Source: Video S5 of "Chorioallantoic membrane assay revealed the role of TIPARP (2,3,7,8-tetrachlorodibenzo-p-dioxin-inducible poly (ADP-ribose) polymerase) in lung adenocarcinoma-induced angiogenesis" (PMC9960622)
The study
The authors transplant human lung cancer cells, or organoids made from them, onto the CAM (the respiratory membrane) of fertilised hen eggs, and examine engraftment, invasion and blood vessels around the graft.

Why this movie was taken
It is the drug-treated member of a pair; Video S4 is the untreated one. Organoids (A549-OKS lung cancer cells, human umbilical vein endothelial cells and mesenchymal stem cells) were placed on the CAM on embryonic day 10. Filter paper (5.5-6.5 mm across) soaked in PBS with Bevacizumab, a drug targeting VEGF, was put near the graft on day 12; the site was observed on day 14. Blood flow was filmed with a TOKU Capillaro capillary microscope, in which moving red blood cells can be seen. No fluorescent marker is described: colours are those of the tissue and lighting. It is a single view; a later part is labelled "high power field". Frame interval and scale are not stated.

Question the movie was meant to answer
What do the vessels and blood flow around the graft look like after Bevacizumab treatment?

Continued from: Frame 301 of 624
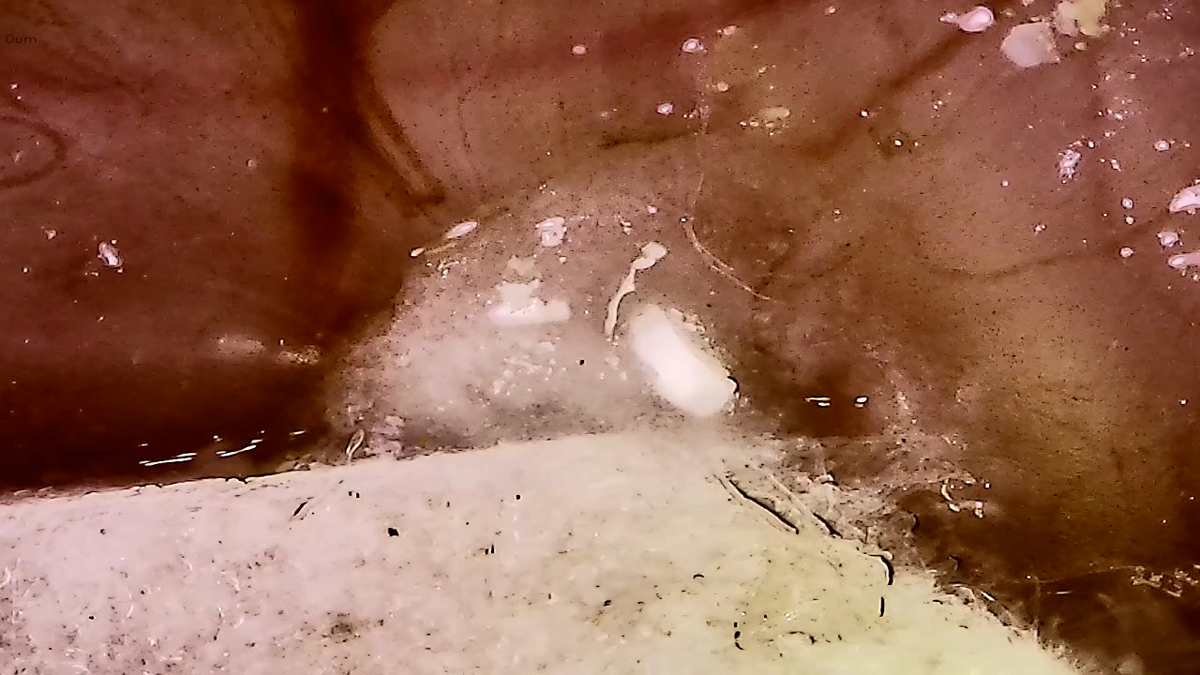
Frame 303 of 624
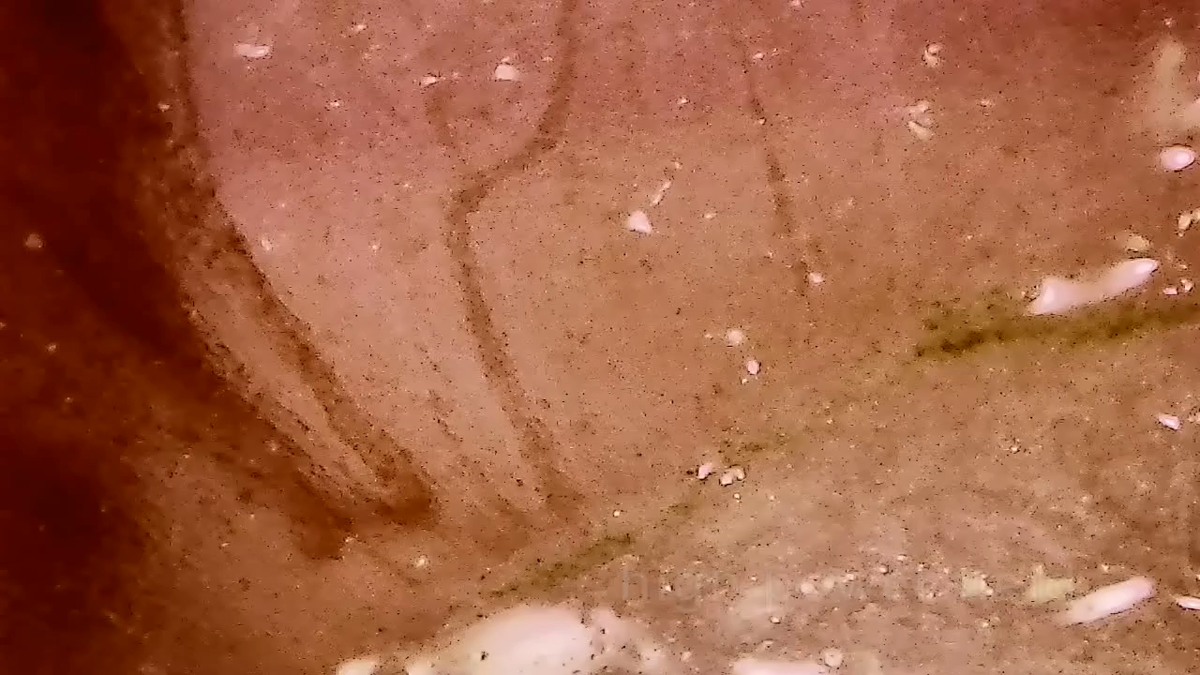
The vessels have not changed in these two frames: the movie has cut to the high power field, so the new layout and tone are not growth or a drug response. The view is the trunk-side edge of the graft enlarged about threefold, since the trunk, the branch tip and the pigmented line at the graft margin recur in the same arrangement. The curved branch I treated as single is now better read as at least two blood-filled limbs that come close together and end bluntly beside the graft. They could form a loop, run as an artery-vein pair, or dive deeper. The end of the limb nearer the kinked vessel hooks toward the other, which favours a loop.

A kinked finer vessel also fades near this edge, and a thinner one disappears before reaching it. That fits few superficial vessels entering the graft, but opaque tissue or focus could hide continuations, so it does not show pruning by Bevacizumab. The pigmented line is probably a fold or tissue margin, perhaps stained; its tone is unlike the blood-filled vessels. Red-cell movement, already detectable in the branch at low power, should be easier to read here, but needs following frames.

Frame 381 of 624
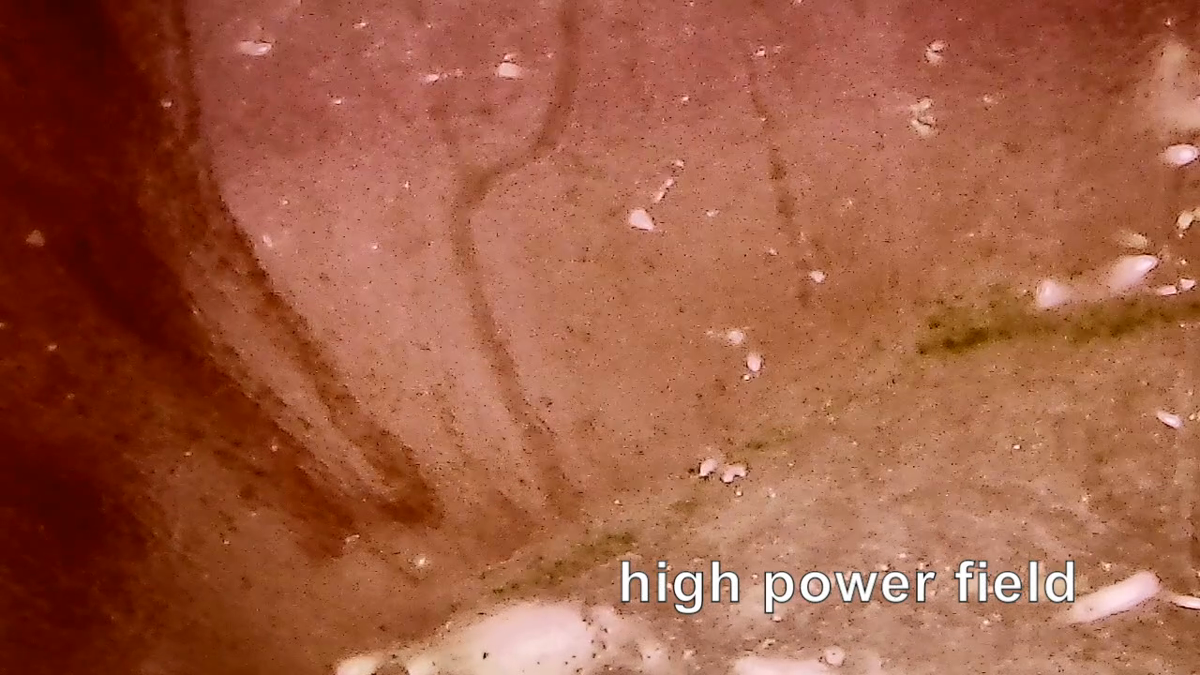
Blood flows toward the graft in the limb nearest the kinked vessel. Dark patches, probably packed red cells, step down its length toward the blunt end, typically by about a quarter of the limb's width every two frames. They surge and slow about every 20 frames, while the walls hold still. The regular surge is probably the heartbeat; in other work chorioallantoic arteries pulse while veins barely do (PMC4696805), so this limb is likely arterial.

At the hooked end the movement bends toward the other limb, and along the dark vessel on the trunk side blood moves away from the graft, more slowly. Arterial blood therefore probably turns back at the graft's edge, by a loop or a shunt to a vein. The turn is fainter than the inflow, and the outer limb is too dark to follow throughout. The blunt ends stay fixed, so they are turns or dives, not leaking or growing tips.

In the thinner vessel, separate dark segments creep toward the graft far more slowly. A wet highlight near the pigmented line splits, so the surface probably tilted slightly. Nothing indicates remodelling, and stable calibre cannot be credited to Bevacizumab without the untreated movie.

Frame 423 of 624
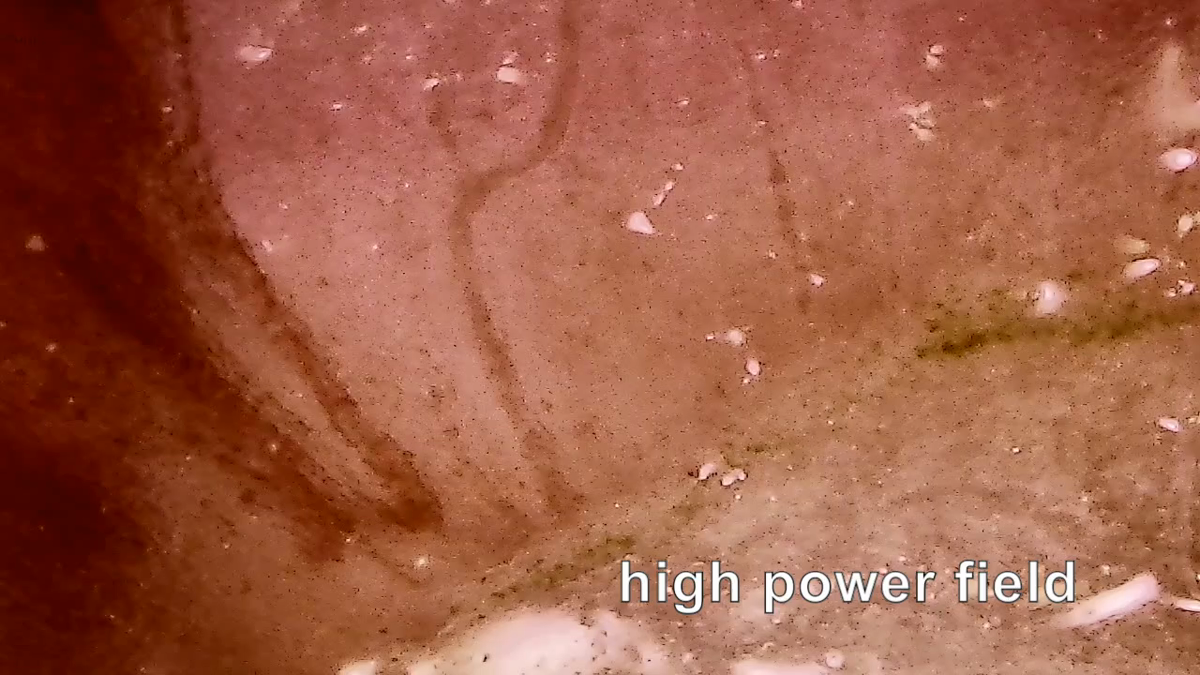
Blood keeps pulsing toward the graft in the limb nearest the kinked vessel. Its darker and paler stretches do not merely exchange places: they travel toward the blunt end, by about a third of the limb's width every two frames, which fits packed red cells and plasma-rich gaps. The margins stay fixed.

The thinner vessel is broken into beads and short dark segments whose spacing varies; by the end its upper part is faint while a spindle-shaped segment stands out below. The segments drift toward the graft more than ten times more slowly than blood in the limb. Sparse red-cell clumps creeping through a narrow lumen would do this, so this vessel is perfused, but poorly.

A faint side vessel meets the kinked vessel at its bend and becomes easier to trace at times. The bend is therefore probably a branch point, not just a kink. Its fading and returning follows roughly the same 20-frame rhythm as the limb's flow, so its red-cell filling probably rises and falls with the heartbeat; this is not sprouting. The blunt ends stay fixed, with no spreading blood and no remodelling attributable to Bevacizumab.

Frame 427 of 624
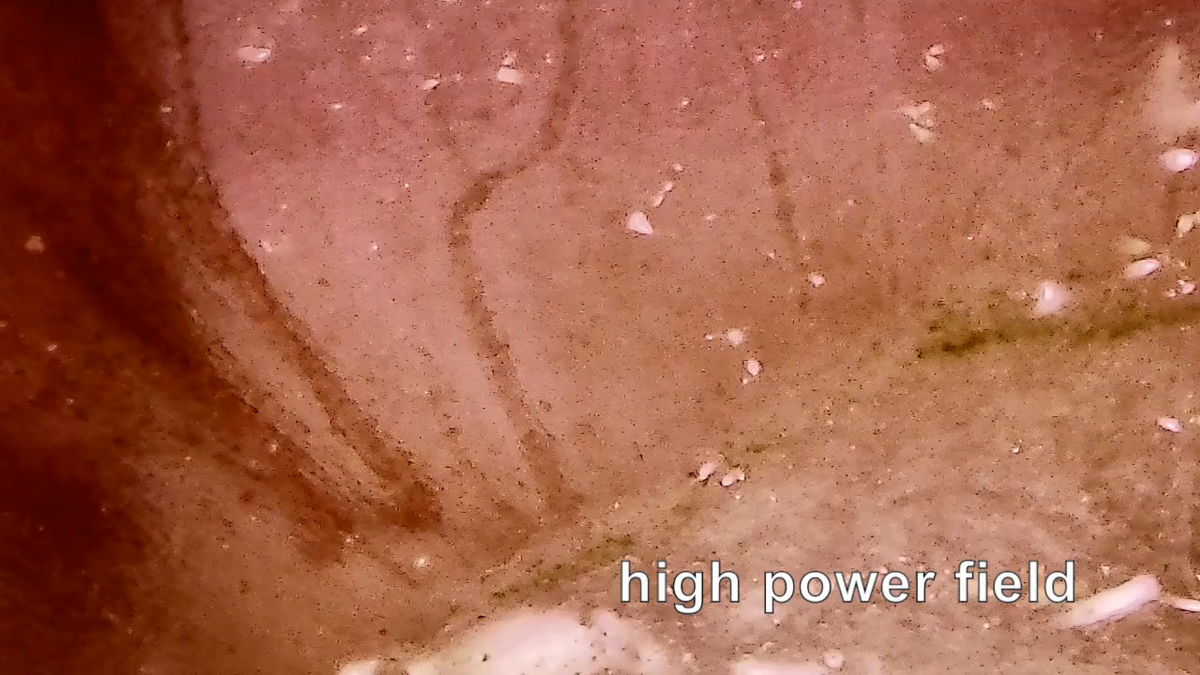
The vessels beside the graft carry moving blood: even within these four frames, the dark pattern in the limb nearest the kinked vessel shifts toward the blunt end by about a third of the limb's width per two frames, while the walls, bend and blunt ends stay put. The mottled dark and pale stretches in that limb even out somewhat, as new columns arrive.

The side vessel at the bend becomes harder to see, and the bend of the kinked vessel darkens. The side vessel's fading is within its usual rhythmic swing, so it probably reflects a brief fall in red-cell filling, not closure. The darker bend fits a column of red cells passing through it, though no group can be followed through this faster-changing vessel. The thinner vessel hardly changes: its upper part stays faint above the spindle-shaped segment, as expected if its red cells creep too slowly to refill it in so short a time. Such rapid changes reflect filling or contrast, not a Bevacizumab effect on vessel growth.

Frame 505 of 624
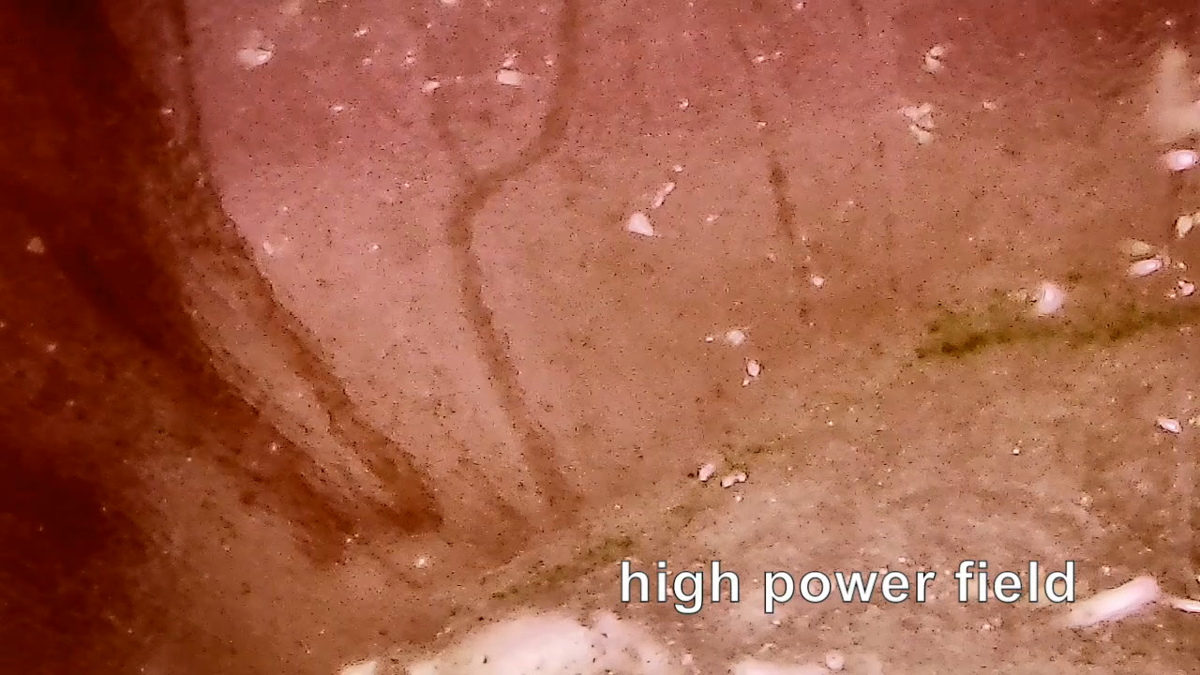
Blood continues to surge toward the graft in the limb nearest the kinked vessel. Dark columns advance along it at a speed that rises and falls about every 20 frames, probably with the heartbeat, and near its hooked end the movement still bends toward the other limb. On the trunk side blood still moves away from the graft. This strengthens the reading of a loop or artery-to-vein connection at the graft's edge, although the return path is fainter than the inflow.

The side vessel fades in and out with the same period and is now traceable almost to the bend, making a Y-shaped junction. An existing channel whose red-cell filling follows the pulse explains this; changing sharpness does not, because neighbouring tissue shows no such rhythm. The kinked vessel gives only a weak sign of fast movement toward the graft.

The thinner vessel is still segmented, its segments still creeping graftward, and it fades before the graft. The two blunt ends neither extend nor spread. Bevacizumab could have limited vessel entry earlier, but no growth or pruning is visible here, and only the untreated movie could support that comparison.

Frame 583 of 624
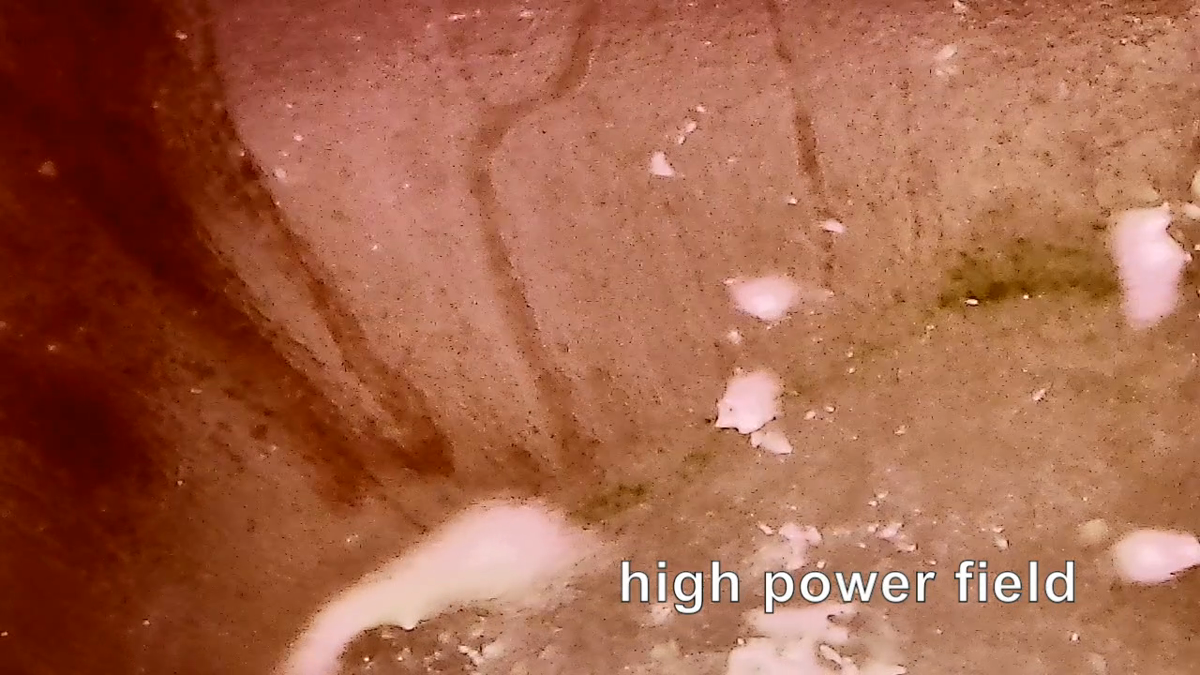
The membrane beside the graft now moves as one sheet: it hardly shifts at first, then its vessels and the graft margin slide together by about two widths of the limb nearest the kinked vessel. Embryo or amnion movement below could lift and tilt it, but the egg or microscope moving would look similar. The wet highlights meanwhile enlarge, merge and appear in new places, so a changing surface angle or fluid film is likelier than pale tissue growing over the vessel ends.

The two limbs and the kinked vessel keep their spacing and width, so this movement does not visibly compress them. Blood still runs toward the graft in the limb nearest the kinked vessel, though its pattern is harder to read once the sheet moves. The thinner vessel, previously segmented, becomes a darker, more continuous thread along the same course, while the kinked vessel does not darken. That fits more red cells in an existing slow channel, though the new tilt or focus could also reveal it.

A fine line, faint before, now shows more clearly from the blunt end of the outer limb toward the graft. If it is a vessel rather than a fold, that end is not a complete stop. No Bevacizumab effect can be read from these changes.

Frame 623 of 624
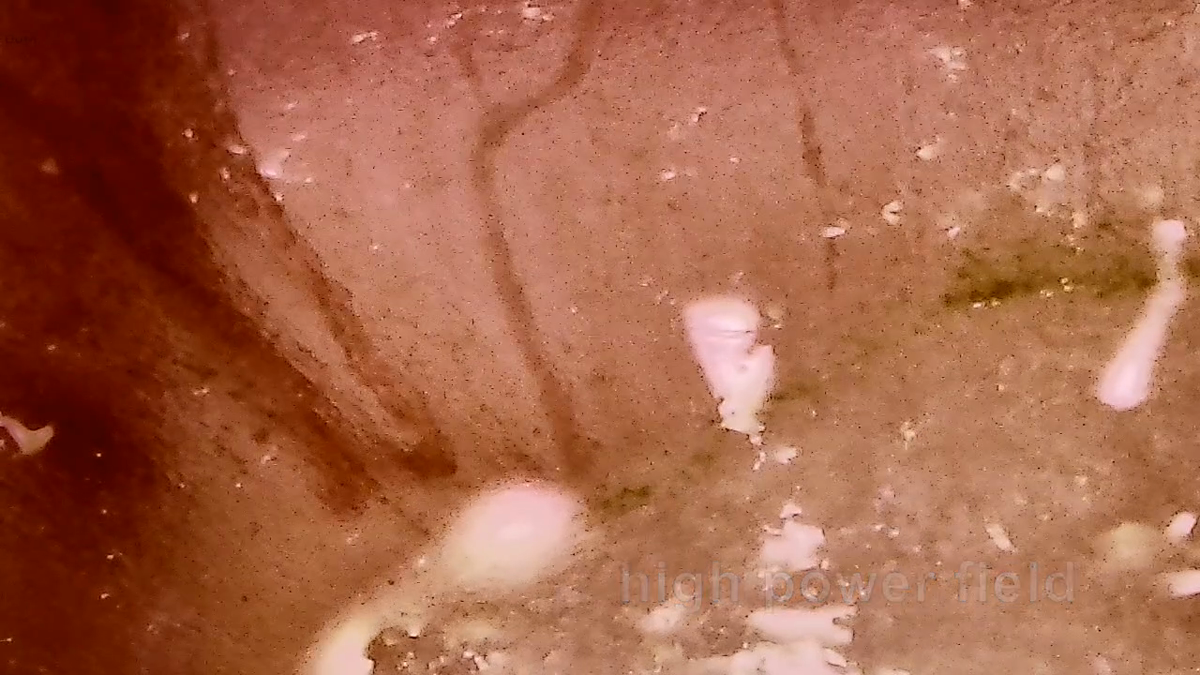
The membrane's wet surface is still changing shape, but the vessels beneath it hold nearly still, so the sheet is now probably tilting or its fluid film draining rather than shifting sideways. Wet highlights near the thinner vessel join while the one across the pigmented line lengthens, mostly early in the interval, then narrows at the middle. No vessel bends with them. Embryo or amnion movement could drive this, though drainage alone might.

Blood still travels toward the graft in the limb nearest the kinked vessel, with larger steps between frames than before. That could mean faster flow, but the altered surface and the short stretch make the speed uncertain. The kinked vessel ends as a more even dark column, and its side vessel is clearly traceable to the bend, supporting an existing branch with variable red-cell filling; altered glare or focus could also reveal it. The fine line by the outer limb's blunt end persists, so a continuation toward the graft remains possible.

As the movie closes, perfused vessels border the graft, with few visibly entering it. Whether Bevacizumab caused this pattern needs the untreated movie.

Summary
The embryo's heart fills the chorioallantoic vessels, while graft-derived VEGF would be expected to recruit vessels and Bevacizumab to block that signal. Two days after treatment, a broad trunk and smaller vessels border the graft, but few can be traced into its pale tissue. At low power (frames 1-301), a pale body beneath the membrane, probably the embryo or its membranes, moved back and forth by frame 153, withdrew by 163 and drifted back by 287. Field-wide brightening and dimming (frames 79-99 and 165-243) was probably mostly camera exposure. Red-cell columns moved toward the graft in the branch and in a fine vessel beyond the white lump. At high power (frames 303-623), blood surged toward the graft in the limb nearest the kinked vessel about every 20 frames, probably with the heartbeat. It appeared to turn at the hooked end, and a dark trunk-side vessel carried blood away more slowly. A thinner vessel carried sparse clumps more than ten times more slowly. The membrane shifted as a sheet between about frames 525 and 583. No sprouting, pruning or fresh bleeding was visible. Real durations and speeds are unknown.

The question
The movie answers what remains: after Bevacizumab, blood-filled vessels run up to the graft's margin and carry moving blood, but few visibly enter it (frames 1, 289, 423 and 623). Direction and rhythm are clear in one limb (frames 303-505), and the slow graftward creep in the thinner vessel is also readable. The return path is less certain, and the kinked vessel gives only a weak graftward signal. Opaque tissue or focus could hide deeper vessels, and the fine line near the outer blunt end may be a continuation. In the untreated Video S4, many fine vessels fan into the pale graft, and some carry moving blood. The sparser approach here is what Bevacizumab would be expected to produce. One egg of each, filmed at one time with different framing, cannot show that the drug caused it; replicate eggs and views before treatment are needed.

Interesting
1. A pigmented line follows part of the graft margin (frames 423 and 623), with a tone unlike the blood-filled vessels. Similar pigment lies around the untreated graft in Video S4, so it need not be a drug effect. It could be biliverdin from an old bleed, stain or a tissue fold. Confidence in any origin is low; histology with iron staining and pigment spectroscopy would help.

2. Inflow in one limb, a turn at its hooked end and outflow on the trunk side suggest a hairpin or artery-to-vein shunt that returns blood before it enters the graft. I am confident of the inflow and moderately confident of the turn and return. Hairpin-shaped large vessels also border the untreated graft, so this shape is not specific to Bevacizumab. Injected fluorescent dextran with depth imaging, plus artery, vein and species-specific endothelial markers, would show the route.

3. Two small vessels are filled differently. The side vessel fades and returns with the 20-frame pulse (frames 303-511), whereas the thinner vessel holds clumps that creep toward the graft, then darkens by frame 583. Such slow flow can precede pruning in other vascular beds. Confidence is good for the movement, low for its meaning. High-speed imaging of labelled red cells in treated and untreated eggs, followed over days, would test this.

